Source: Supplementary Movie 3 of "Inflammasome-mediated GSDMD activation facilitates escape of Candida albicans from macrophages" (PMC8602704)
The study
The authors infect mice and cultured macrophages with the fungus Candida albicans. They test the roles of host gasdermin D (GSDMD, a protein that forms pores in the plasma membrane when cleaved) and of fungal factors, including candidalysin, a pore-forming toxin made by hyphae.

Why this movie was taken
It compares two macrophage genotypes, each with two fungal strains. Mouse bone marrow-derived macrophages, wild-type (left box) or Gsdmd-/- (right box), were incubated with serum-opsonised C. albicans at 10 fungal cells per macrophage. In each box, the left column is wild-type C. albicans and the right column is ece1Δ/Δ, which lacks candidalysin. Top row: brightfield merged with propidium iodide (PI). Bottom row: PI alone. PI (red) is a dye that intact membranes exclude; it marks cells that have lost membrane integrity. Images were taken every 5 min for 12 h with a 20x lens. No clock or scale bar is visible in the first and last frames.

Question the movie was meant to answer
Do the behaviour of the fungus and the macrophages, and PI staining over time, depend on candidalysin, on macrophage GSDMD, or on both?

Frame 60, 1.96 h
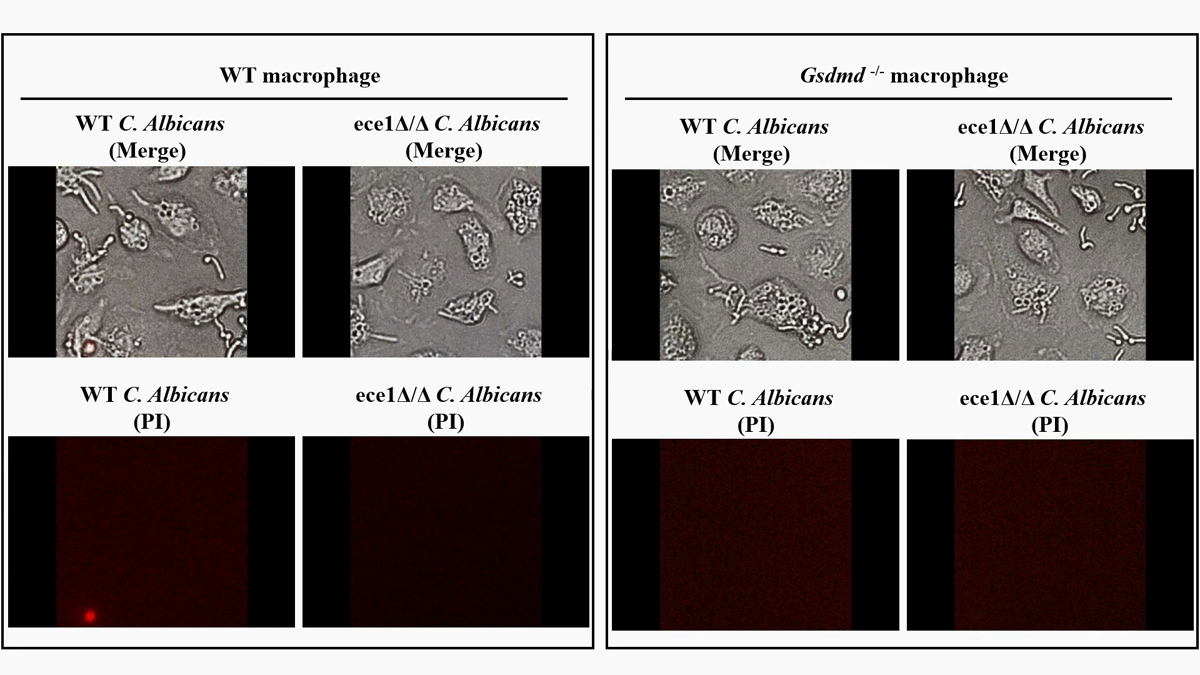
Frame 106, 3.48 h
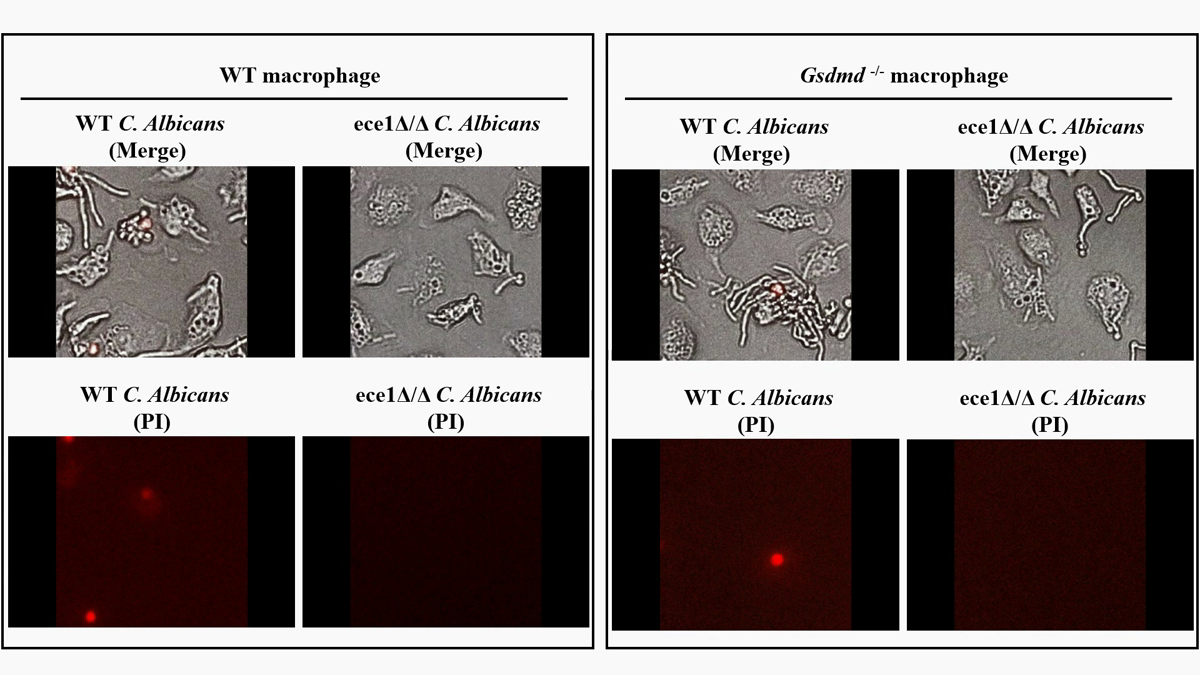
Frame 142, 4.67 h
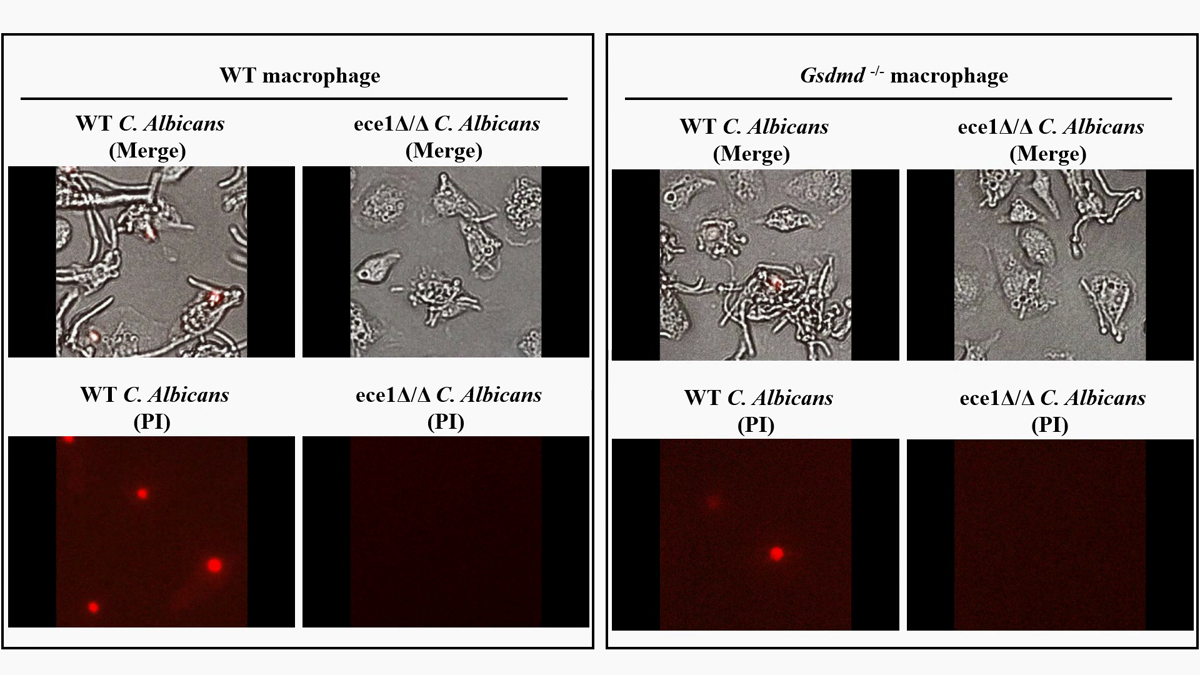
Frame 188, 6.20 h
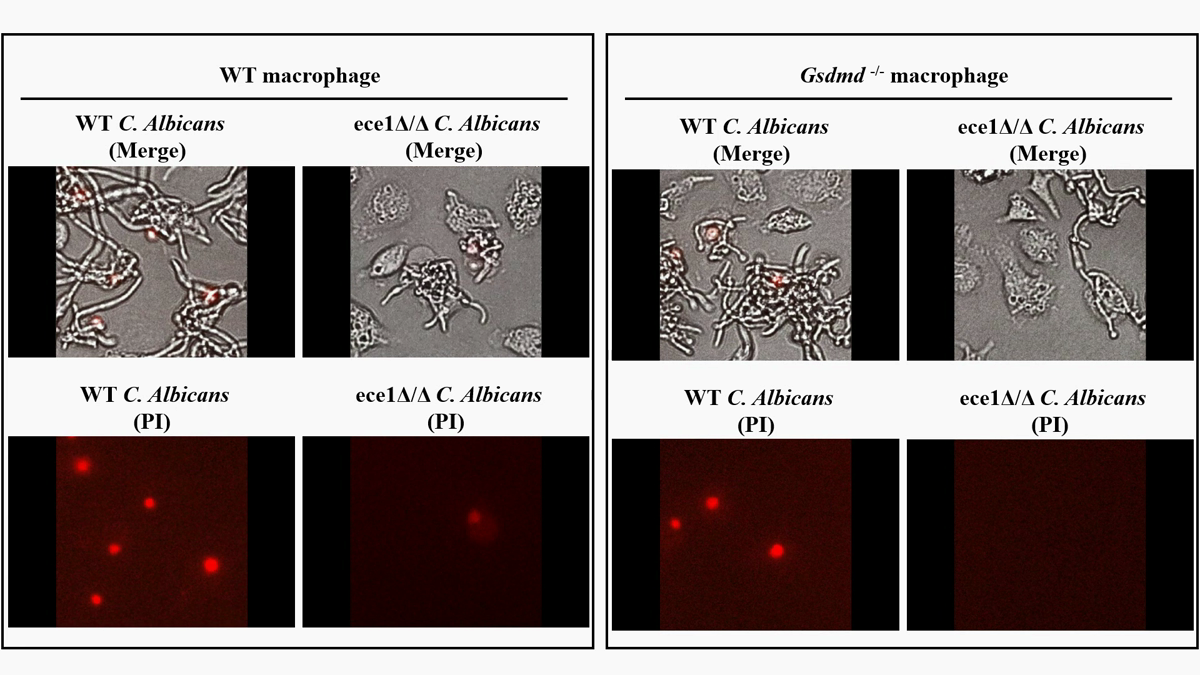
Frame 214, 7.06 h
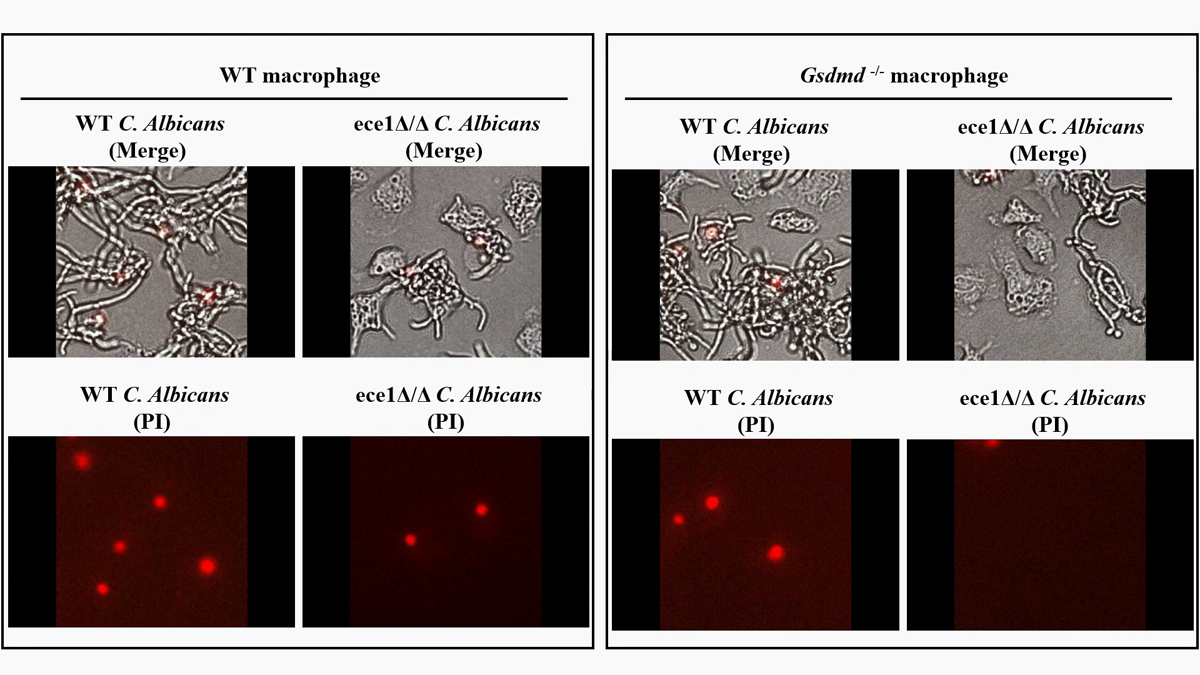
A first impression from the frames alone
Fungal genotype seems to set when breaches start; macrophage GSDMD seems to set how many occur. Seen: first PI is at about 1.4 and 2.1 h with WT fungus (WT, Gsdmd-/- macrophages) and about 6.1 and 6.6 h with ece1Δ/Δ. Final counts are about six, three, two and one. Candidalysin loss shifts onset by hours, while GSDMD loss shifts it little but goes with about half the count for each strain. Inference: candidalysin may set onset and GSDMD extent or amplification, a different model from two interchangeable pores. Counts are tiny and macrophage and fungal densities are unmatched.

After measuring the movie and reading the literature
Toxin and host pore both change death rate
In four tiny fields (12 red nuclei at the end, about 40 macrophages), losing the fungal toxin goes with a later first membrane break and losing the host pore with fewer breaks, but the paper's 200-cell counts show that toxin loss also cuts the number most, so one factor does not set timing and the other extent.

Not testable or adverse, first: no other movie contains the candidalysin-deficient fungus, there is no ECE1 add-back here, and a wide-field test of simple rate scaling for GSDMD in Movie 1 was not clean.

When Candida albicans is swallowed by a macrophage it grows hyphae and often breaks the cell. Fungal candidalysin and host GSDMD can both make pores. The first reader proposed that one sets when breaches start and the other how many occur.

What is seen. First PI appears at about 0.8 h (WT macrophage, WT fungus), 1.3 h (Gsdmd-/-, WT fungus), 5.9 h (WT, ece1) and 6.5 h (Gsdmd-/-, ece1), after correcting for a still hold at the start. Final counts are 6, 3, 2 and 1, in fields of about 10, 11, 9 and 9 macrophages. The observation holds, but the last onset is one nucleus at the border and no count contrast reaches p = 0.05.

Why the division of labour is not supported. In the movie, toxin loss cuts the count threefold and GSDMD loss twofold. Fig. 6c, at least 200 cells per sample, agrees: PI-positive cells at 12 h read about 64, 45, 23 and 14%, so toxin loss removes 64-69% and GSDMD loss 30-39%. Candidalysin therefore affects extent more. As cumulative hazard, ece1 is 0.17-0.26 and Gsdmd-/- 0.56-0.69 of its control at 4 of 4 time points. With ten cells, such rates give median first events of 1.2, 1.8, 4.4 and 6.3 h, so onset and count are linked.

What speaks against my reading. In Movie 1 (65 v 38 nuclei) early events are nearly equal, 5 v 4 by 1.25 h, before the count ratio falls to 0.34 at 3 h; constant scaling predicts a later fifth event (1.64 v 1.26 h seen, p = 0.07-0.11 at 90-130 cells). Half-time is later without GSDMD, 4.6 v 3.0 h, but p = 0.11. The reader's statement that GSDMD loss shifts onset little is thus not excluded. The ece1 ratio rises slightly with time, and LDH (Fig. 6d) suggests interaction rather than a constant factor. Fig. 5 shows less cleaved GSDMD with ece1, so the two are not independent. The simulation uses the same study's curves and is only a consistency check.

Literature. The source plots both effects without separating onset from extent. Kasper et al. found that ECE1 loss lowers PI damage in both early and late phases.

Verdict: observation confirmed; strict onset/extent model not supported; rate change plus small samples about 65%; cause untested; effects already plotted in the source.

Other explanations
1. Strict model: candidalysin sets onset, GSDMD sets extent. For: movie order and counts; Movie 1's early events are near-equal without GSDMD while later ones are fewer, so the GSDMD half is not excluded. Against: toxin loss lowers extent more than GSDMD loss in the movie and Fig. 6c; GSDMD loss already gives ~0.6 of PI+ at 3 h in Fig. 6c, though at 3 h with WT fungus this is not marked significant. About 5%.
2. Softer form: candidalysin affects both onset and extent; GSDMD acts mainly after the first ~1-1.5 h. For: Movie 1; GSDMD cleavage is reported from 4 h (text). Against: one pair of fields, p = 0.07-0.11; Fig. 6c ratios are flat from 3 h. About 20%.
3. Field choice and cropping alone. For: edge cells supply one first event (Gsdmd-/-/ece1) and parts of three counts; the first Gsdmd-/-/WT cell carries a large fungal cluster. Against: direction is shared by Fig. 6c. About 8% as the whole cause; likely part of the exact sizes.
4. Display or dye artefact. Against: positive nuclei rise 150-200 grey levels above background and the hypha-deficient panel of Movie 2 counts 0 throughout, although Fig. 4f plots about 8% there, so that crop is not fully representative. About 2%.
5. Slower ece1 hyphal growth. Against: Fig. S4b plots longer, not shorter, intracellular hyphae with ece1; not measured by me in the movie.

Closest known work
Nearest: PMC8602704 (source; opened). Same fields and four-way PI time course, same direction of both effects; it does not separate onset from extent. Left as new: only that untested separation.
PMC6189146 (Kasper 2018; opened, passages): PI time courses with ECE1 re-integrant in human macrophages; deleting ECE1 or the candidalysin sequence reduced damage 'in both phases', against a pure onset role. Differs: no GSDMD knockout, human cells; caspase-1 inhibition had little effect on killing there.
PMC4888881 (mmm1 mutant; opened, passages): another C. albicans mutant delays inflammasome activation by up to 10 h, with a threshold idea. Different gene, no GSDMD test.
PMC6325245 (opened, passages): suggests C. albicans NLRP3 activators act with different kinetics; IL-1β, no PI onset/extent split.
PMC7471981, PMC13426942 (reviews): seen only as search openings.

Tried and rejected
Reader's time scale: rejected because of the opening still hold. Raw peak counts: inflated by edge and transient peaks, so tracks were checked. My earlier claim that Movie 1 shows GSDMD loss clearly delays death: weakened, since half-time differs by 1.5 h but event-time shape gives p = 0.11 and early events are near-equal. Lag-plus-plateau fit to Movie 1 (rate 0.33 v 0.12 per h, plateau 67 v 53, lag 1.07 v 0.56 h) is descriptive only: its Gsdmd-/- lag is shorter and its plateau exceeds the count seen. Movies 4 and 5 as surrogates: Casp1/11 loss 83 v 34 nuclei, half-time 1.85 v 3.1 h, KCl 85 v 47, 2.5 v 3.3 h; one field each, different perturbations, some pre-stained cells, KCl fit hit its bound. First script failed.

